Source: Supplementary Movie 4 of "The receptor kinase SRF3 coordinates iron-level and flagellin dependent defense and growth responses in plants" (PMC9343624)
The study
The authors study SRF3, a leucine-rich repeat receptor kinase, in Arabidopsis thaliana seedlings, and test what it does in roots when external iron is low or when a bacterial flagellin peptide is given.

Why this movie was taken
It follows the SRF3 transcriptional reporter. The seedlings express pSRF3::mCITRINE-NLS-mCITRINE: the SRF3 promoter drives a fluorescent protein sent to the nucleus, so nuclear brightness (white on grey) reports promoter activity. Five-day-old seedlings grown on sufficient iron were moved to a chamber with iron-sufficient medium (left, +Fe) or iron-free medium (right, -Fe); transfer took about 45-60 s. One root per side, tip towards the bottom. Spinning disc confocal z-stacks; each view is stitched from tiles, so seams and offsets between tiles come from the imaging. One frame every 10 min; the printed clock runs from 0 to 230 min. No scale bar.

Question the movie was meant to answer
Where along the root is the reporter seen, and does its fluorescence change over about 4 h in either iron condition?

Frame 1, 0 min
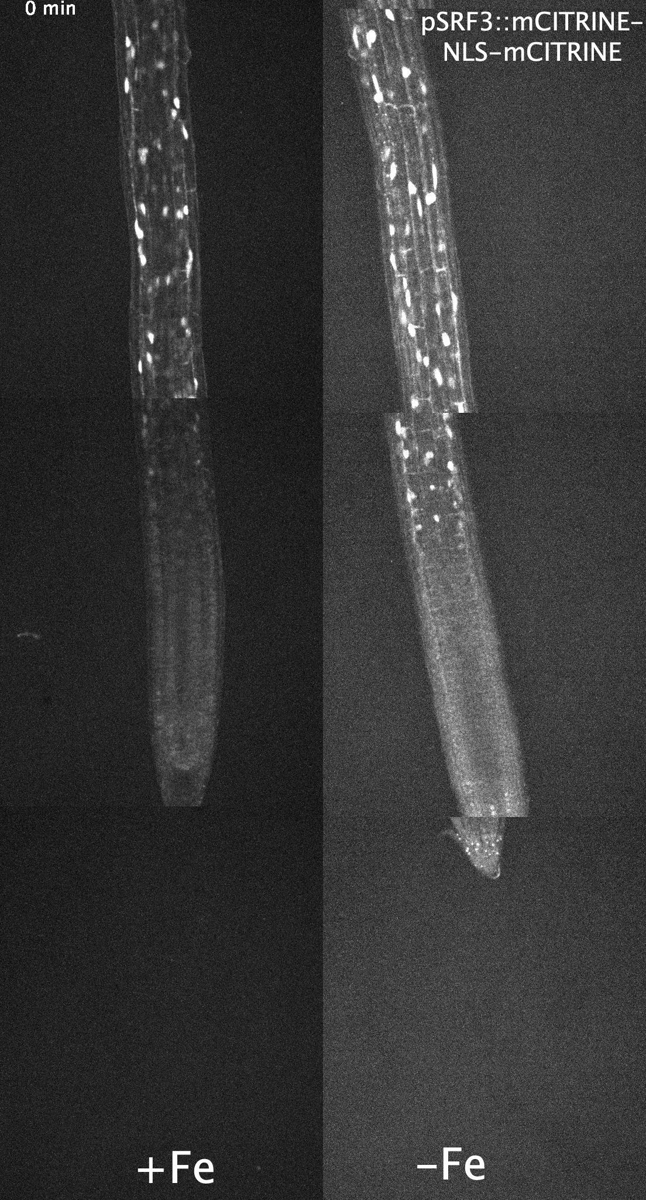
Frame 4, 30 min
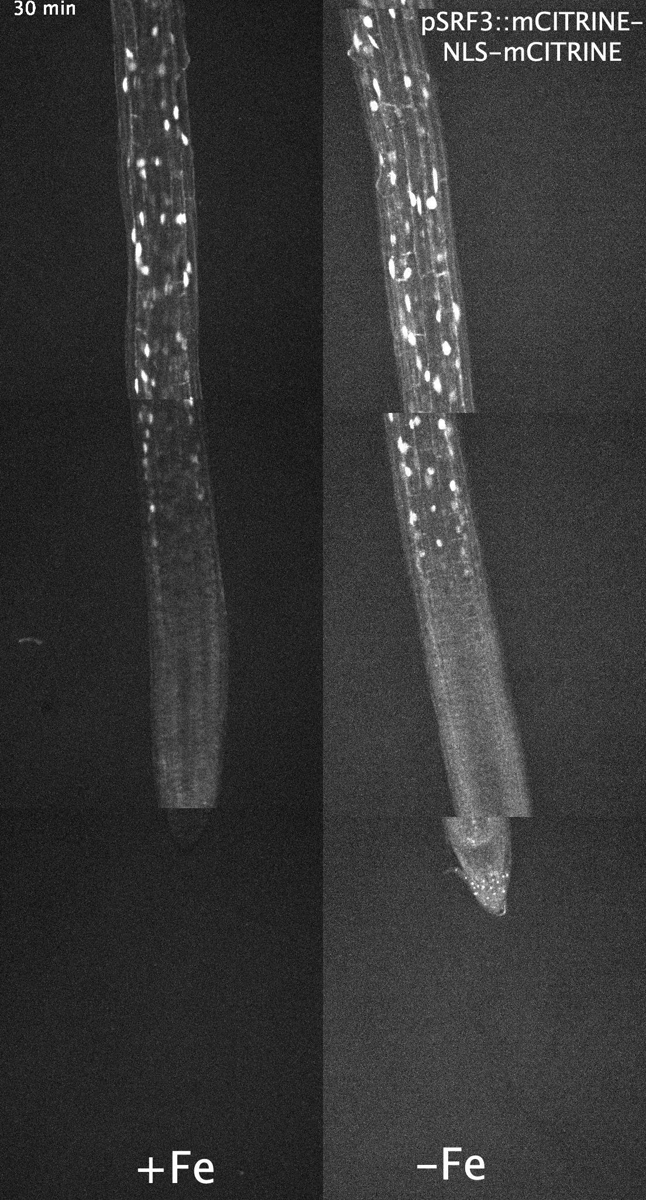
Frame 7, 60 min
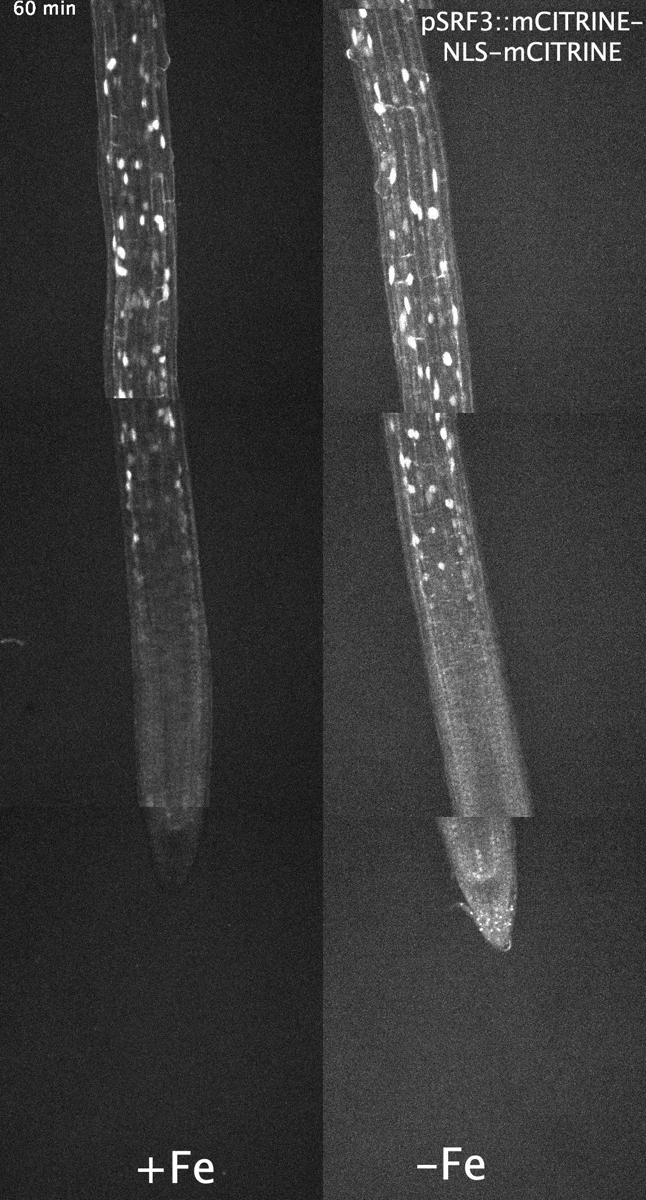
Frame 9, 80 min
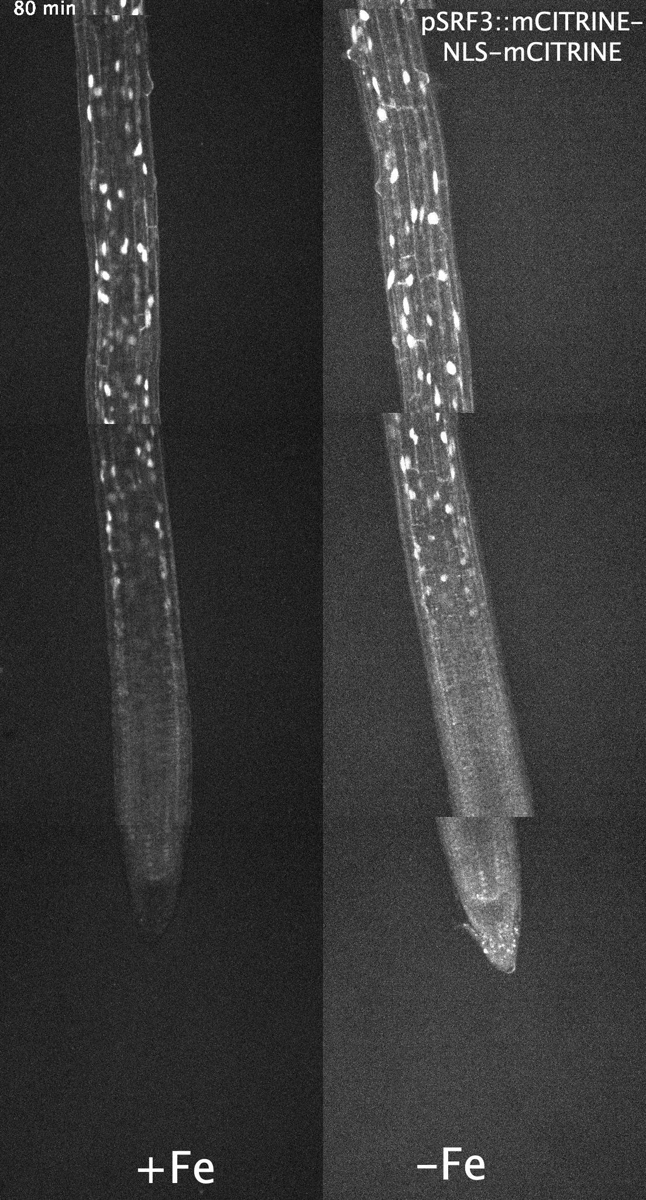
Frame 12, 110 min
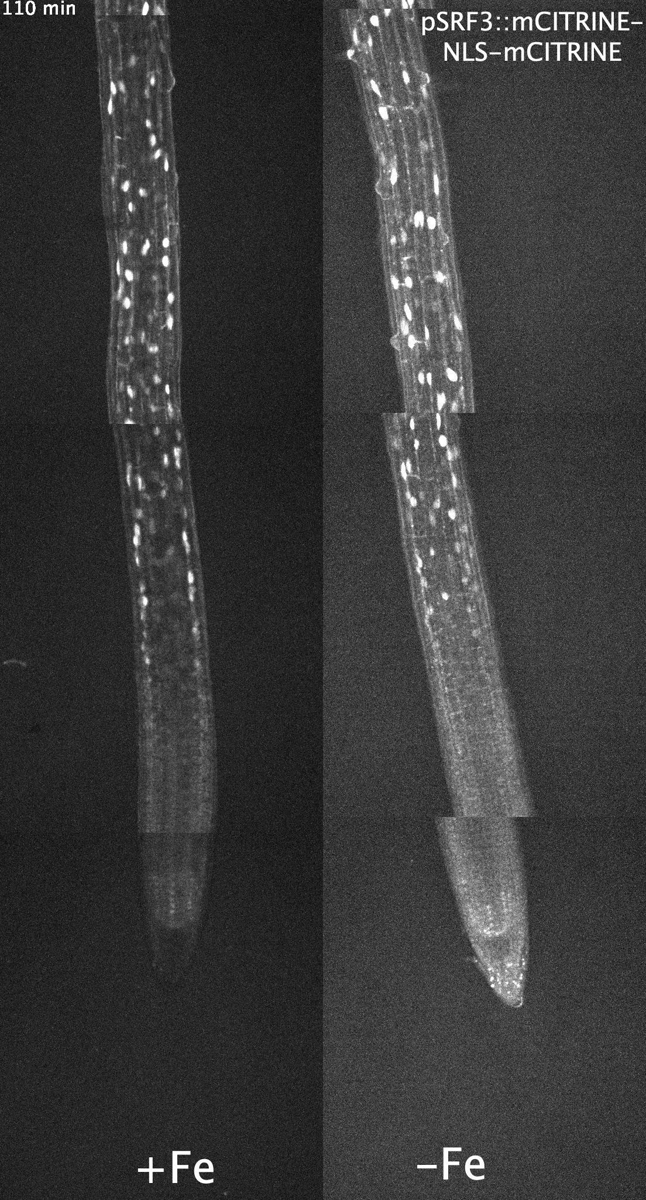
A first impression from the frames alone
The iron-sufficient control is not at steady state: its reporter front catches up with the tip, then keeps pace. In the frames, the +Fe zone just shootward of the meristem is almost free of bright nuclei at 0 min. It fills with distinct nuclei through 110 min, faster than the tip advances, and the front then roughly keeps pace with the tip. A fixed developmental switch in a steadily growing root would hold the front at a constant distance from the tip throughout. An initial catch-up suggests that promoter activity or elongation-zone maturation was below its steady value at the start, or rose after transfer, for example through touch, light, fresh medium or recovery from earlier suppression. This is inference. It matters because the change in the control is larger than the change in the −Fe root, so the contrast could be a mounting response that −Fe lacks rather than a loss of expression without iron. mCITRINE maturation delay, the tile seam and focus drift are alternatives.

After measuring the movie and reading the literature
Control root's reporter zone also shifts after transfer
In the one root kept on normal iron, the zone of glowing nuclei moved closer to the growing tip during the first one to two hours after transfer and then roughly kept pace with it; why it moved was not tested.

The SRF3 reporter lights nuclei as cells leave the meristem. In a steadily growing root the edge of the lit zone should stay a fixed distance behind the tip. In the single iron-sufficient root filmed, it does not: it starts near 397 pixels from the quiescent centre, falls to about 288 by 90-140 minutes, roughly holds, then recedes slightly. The early fall appears at 4 of 4 brightness thresholds.

Nuclei near the edge brighten: 11 of 15 tracks at least double. Only 8 of the 15 stay within 30 pixels of their starting distance, and 5 of those double, so brightening in place is likely but approximate. Nuclei on the right flank dim before they brighten, and average brightness over all tracks is not sustained late.

Imaging exaggerates the effect. A seam darkens the zone in frames 1-2, the tip is clipped in frames 4-7, hiding perhaps 20 pixels, and surface nuclei enter from frame 18. The corrected shift is nearer 90 pixels at the threshold quoted.

The cause is untested. It would need unmoved roots, replicates and a second nuclear marker in the same root; none exist here. The nearest substitute is a constitutive nuclear marker in other roots. In Movie 3 on sufficient iron, its dense zone shortens by two measures (340 to 250; 268 to 217 pixels) but the third shows no net trend. Movie 6 shows none. In Movie 3 without iron the measures conflict. I favour a growth zone resettling after transfer, with the reporter following development (about 0.45), since a later SRF3 paper ties the promoter to developmental status. Against that, the constitutive marker's nuclei do not brighten, its group curve falls while the reporter's rises, and mean root growth is nearly linear from the start. A modest promoter response to transfer therefore remains possible.

The idea that low iron lacks a mounting response is not supported. The low-iron root recedes by a similar amount (309 to 393 pixels) from a different starting point. In the paper's group data at two hours, low iron with ferrozine shortens the distance (p=0.005), the opposite sign.

The paper partly contains this: Fig. 2d plots a small rise for iron-sufficient roots (n=16), unremarked in the passages read. Adaptation after chamber transfer is a known concern. What is left is a caution: reporter comparisons soon after transfer may rest on a moving control, seen here in one root.

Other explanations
1. Transfer-induced rise of SRF3 promoter activity in +Fe. For: 11 of 15 nuclei brighten with no H2B rise (different roots); Fig. 2d group +Fe rise while H2B falls. Against: Movie 3 zonation shift in 2 of 3 measures; stable reporter; no unmoved control. About 0.2.
2. Optical causes or tilt (seam shading, clipped QC, focus, rising background 35->43 in the bottom tile). For: seam step in frames 1-2; right flank dims before it brightens; texture jump at frame 18. Against: flat central texture in frames 1-17; decline at 4 of 4 thresholds; decline in frames 1-3 (419, 407, 363 px) before clipping. About 0.2 as main cause; a certain contributor to size.
3. Root-to-root variation and drift from an atypical start. For: one root per side, starting at 397 and 309 px. Against: the group +Fe curve also rises. About 0.15.
4. mCITRINE maturation lag alone: at constant growth it gives a constant offset, so it does not by itself predict catch-up (inference). Below 0.05.

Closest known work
Nearest: PMC9343624 (source, opened): Fig. 2d group rise in +Fe and Supp. Fig. 5a front distance at 2 h. Left as new: only the time course of front position in one +Fe root, and the remark that the control drifts.
PMC13666039 (opened, passages): promoter tied to developmental status; no front time course in the passages read.
PMC3120859 (opened, passages): transfer from agar to a liquid imaging chamber named as a possible cause of growth transitions, over about 21 h; different marker.
PMC11085590, PMC10671601 (abstracts only): kinematic measures of the elongation zone.

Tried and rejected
Pure seam artefact: rejected for direction (decline in frames 1-3 before clipping, 4 of 4 thresholds), not for size. Pure defocus: made less likely by the flat central texture, not excluded because of the opposite early trend on the right flank. 'Control changes more than -Fe': not shown, about -90 px corrected against +84 px (threshold 45). Cross-correlation velocities: script failed. Track separation rates: negative in frames 1-5 from QC clipping and falling again in frames 16-20 (3-7 px/frame after 11-13), so not used as evidence. Movies 6 and 7: late-frame segmentation failed. A check gave no output and was redone. Four relevant literature searches found no report of this front shift, a limited test.

